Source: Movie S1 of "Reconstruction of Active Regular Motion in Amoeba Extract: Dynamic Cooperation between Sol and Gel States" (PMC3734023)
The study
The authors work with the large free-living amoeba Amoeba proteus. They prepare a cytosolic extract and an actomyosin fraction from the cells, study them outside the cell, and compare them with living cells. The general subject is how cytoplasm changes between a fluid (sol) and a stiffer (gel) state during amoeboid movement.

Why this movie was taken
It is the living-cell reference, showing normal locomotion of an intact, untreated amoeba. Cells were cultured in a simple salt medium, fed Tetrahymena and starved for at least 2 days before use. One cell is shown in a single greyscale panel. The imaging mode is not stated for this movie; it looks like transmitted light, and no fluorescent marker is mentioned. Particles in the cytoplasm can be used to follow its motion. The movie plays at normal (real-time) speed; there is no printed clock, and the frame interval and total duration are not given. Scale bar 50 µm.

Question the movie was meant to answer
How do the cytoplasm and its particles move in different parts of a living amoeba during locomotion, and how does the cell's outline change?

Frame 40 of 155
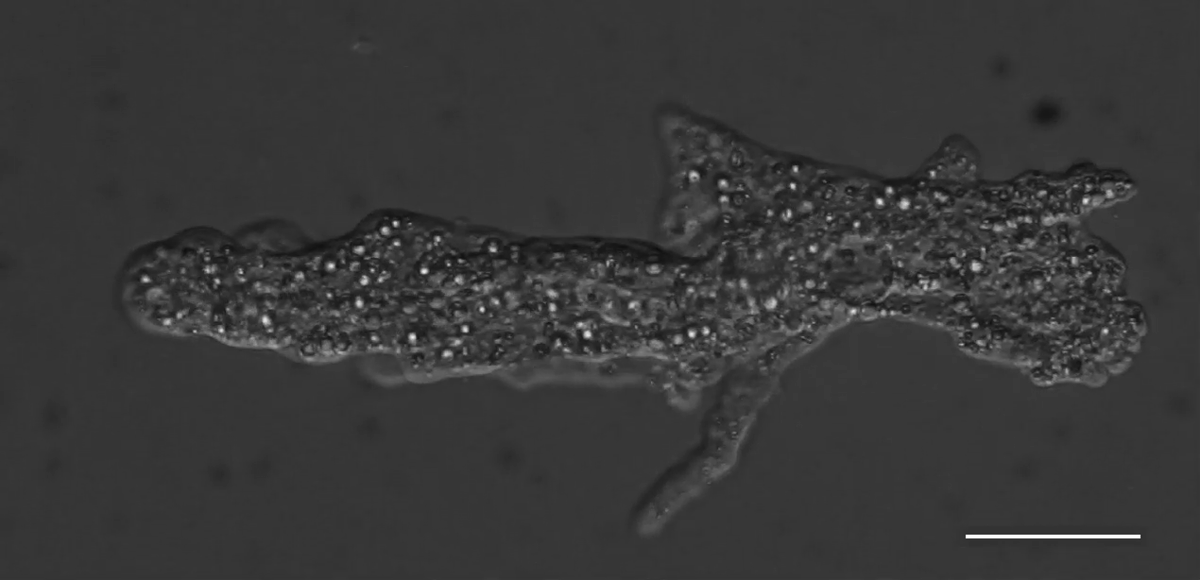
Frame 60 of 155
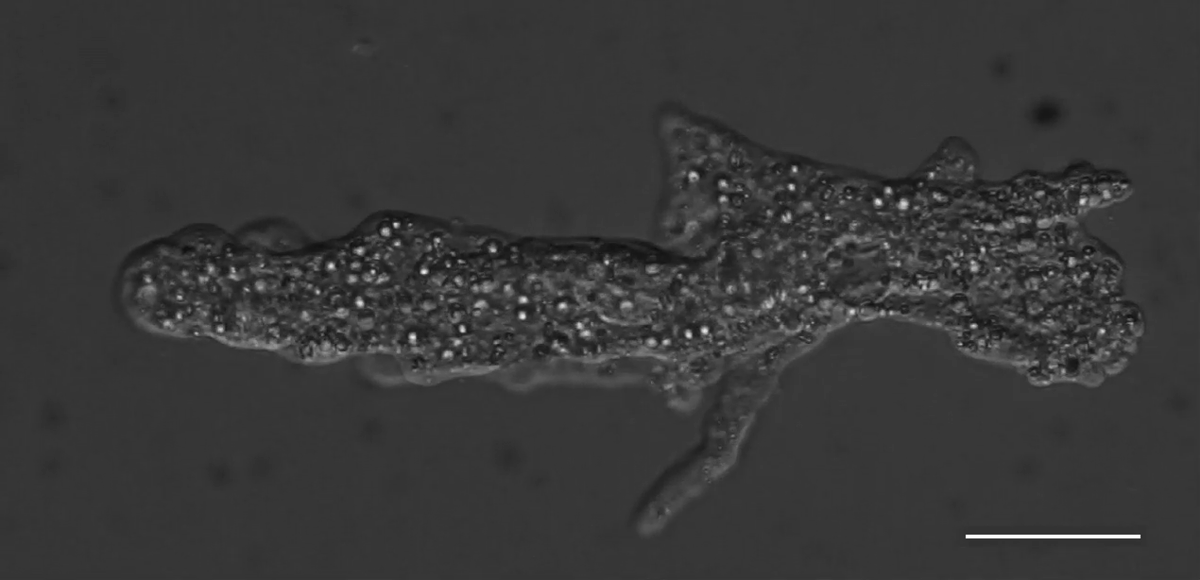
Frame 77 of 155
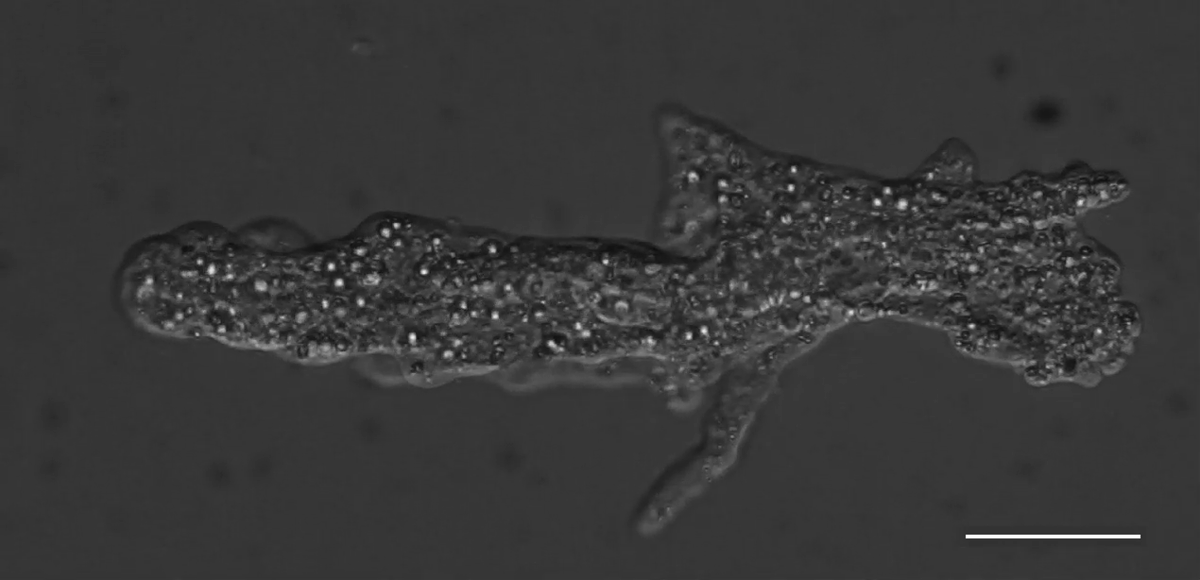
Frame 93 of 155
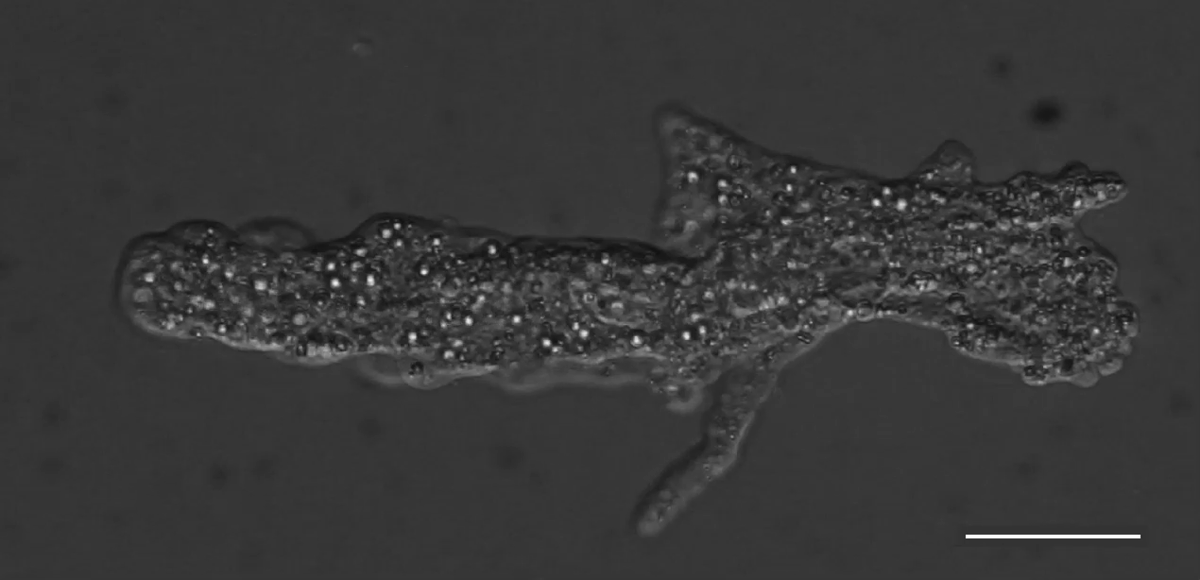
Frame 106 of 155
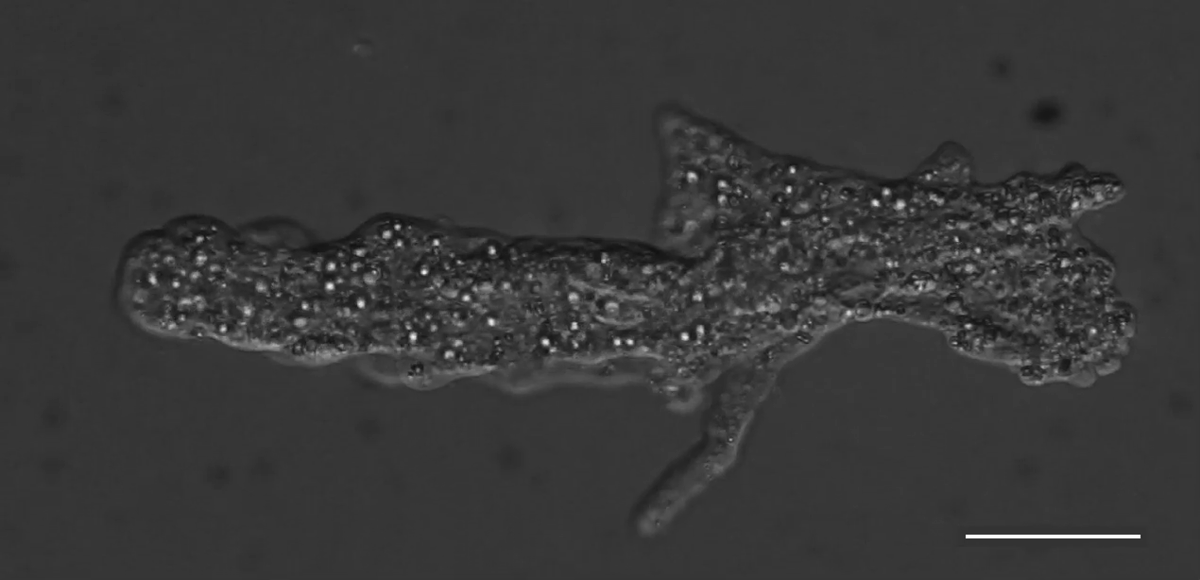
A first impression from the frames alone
The new front lobe starts clear and then fills with mainly small granules. Seen: a smooth shoulder becomes a rounded lobe. Around frames 40–80 its outer part is largely clear. From about frame 89 small granules appear in it, and by frames 115–155 it holds many fine particles, while most large bright granules lie below its base. Inference: a membrane-cortex separation or hyaline cap may form first, then be invaded through a porous old cortical sheet that admits small particles before large ones. A lobe too thin or too far out of focus for large granules could give the same pattern.

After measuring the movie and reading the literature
Clear amoeba bulge later fills with granules
In one crawling amoeba, one clear bulge near the front swelled before granules moved into it, first in its middle and then across its left side, but the data do not show that only small granules can enter or that they pass through a single hole.

The test that would settle the mechanism, actin and membrane imaging in depth across several lobes, cannot be run here. This report concerns one filling lobe in one cell.

In that lobe the clear-then-filled sequence is real. The edge advances about 7.4 µm; the clear depth beneath it grows from 4.2 to 5.7 µm by frame 31 and then shrinks to 2.8 µm. Granule texture rises from 2.7 to above 10, near the body value, while the one adjacent clear lobe stays below 5, which argues against drift or display changes. Filling begins near frames 60-75, earlier than the reader said, and is continuous across a video refresh at frames 90-91.

Filling is uneven. At frame 90 granules are concentrated in one middle band, by frame 105 in two, and then they spread left; the right edge stays almost clear. I first read this as a stream through one narrow spot, because 7 of 7 crossings of the line y=244 fell within 3.5 µm. That did not survive checking: at other lines the share is 3 of 7, 5 of 8, 2 of 7 and 2 of 8, and 13 more tracks first appear inside the lobe. The left base also moves up with the lobe, and the right-flank granule drifts about 4.3 µm. A local opening is possible, but ordinary streaming into the bulge explains the data about as well.

The claim that mainly small granules enter is not established. A fixed threshold shows no large spots in the lobe, but the lobe background is dark; with local contrast the large-bright share is 15% against 20-21%, a slight lean that few independent grains cannot resolve. Of two large grains followed, one enters, then dims and blurs as if leaving focus, and one stops at the base. Neither a sieve nor its absence is proved; the first reader's own caution about focus was sound.

The source paper shows this cell in Figure S1 for sol and gel flow only. It describes cortex breaking in bleb-driven motion and effusion through a hole in its extract. The nearest opened paper shows Dictyostelium blebs starting at cortex gaps and leaving an actin scar; hyaline caps are standard in lobose amoebae. What is left as new is a time course for one lobe. No other opened movie (0 of 3) can test it. Separation of membrane from an old cortex, and any barrier at the lobe base, remain inference.

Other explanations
(1) Porous old cortex admitting small before large granules, 0.1. For: no large spot by fixed threshold in the lobe, slightly smaller local-contrast areas, one large grain stopped. Against: 1 of 2 large grains followed enters, LoG medians are equal. No barrier was imaged. (2) Focus or thin-lobe effect explaining the apparent size difference, 0.6 for the size part only. For: the entering large grain dims and broadens, and the lobe background is dark. Against: small grains in the lobe remain sharp; it does not explain the clear-to-filled change. (3) Ordinary streaming turning into an advancing ectoplasmic bulge with no barrier, 0.45. For: the left base moves up with the lobe and entry is not confined to one site away from y=244. Against: right side lags and stays clear, and the clear depth first grows. (4) Whole effect from focus drift or compression, under 0.05: body sharpness shows no trend (110-136), the neighbour lobe does not fill, grains are tracked in.

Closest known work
Nearest opened: PMC9037949 (passages), Dictyostelium blebs start at local cortex gaps, leave an actin scar and then form a new cortex. Same: clear membrane bulge ahead of an older boundary. Differs: labelled actin, no granule filling. PMC3734023 (source; opened): effusion through a hole, in extract. PMC11673790 (opened, passages): hyaline caps at tips of true pseudopodia in Tubulinea; no filling kinetics. PMC9986612 (opened, passages): A. proteus pressure-driven locomotion; the passages returned did not describe hyaline or granule entry. PMC12687775 (opened, passages): Naegleria blebbing by membrane detachment; no granule entry in passages. PMC12854278 (opened): no match. PMC13064307 (abstract only): hyaline front of coronin-null Dictyostelium excludes ER. Left as new: only the measured time course and uneven filling of one A. proteus lobe. Classic giant-amoeba work (Mast; Grębecki), recalled and not checked, probably describes such hyaline caps already.

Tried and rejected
My own first claim of one entry spot about 3.5 µm wide: withdrawn, since 7 of 7 at y=244 becomes 3 of 7, 5 of 8, 2 of 7 and 2 of 8 at other lines. The chance value of 1.3e-5 printed in a check is not used, because the line was chosen first and the tracks are not independent. My claim that the flanks stay still: withdrawn for the left, weakened for the right. Fixed-threshold size exclusion: biased by dark lobe background, mostly lost with local contrast. LoG upper size tail: includes membrane edge, unreliable. Compression onset at f90-91: rejected. Focus drift: no trend. Other movies: no comparable lobe.

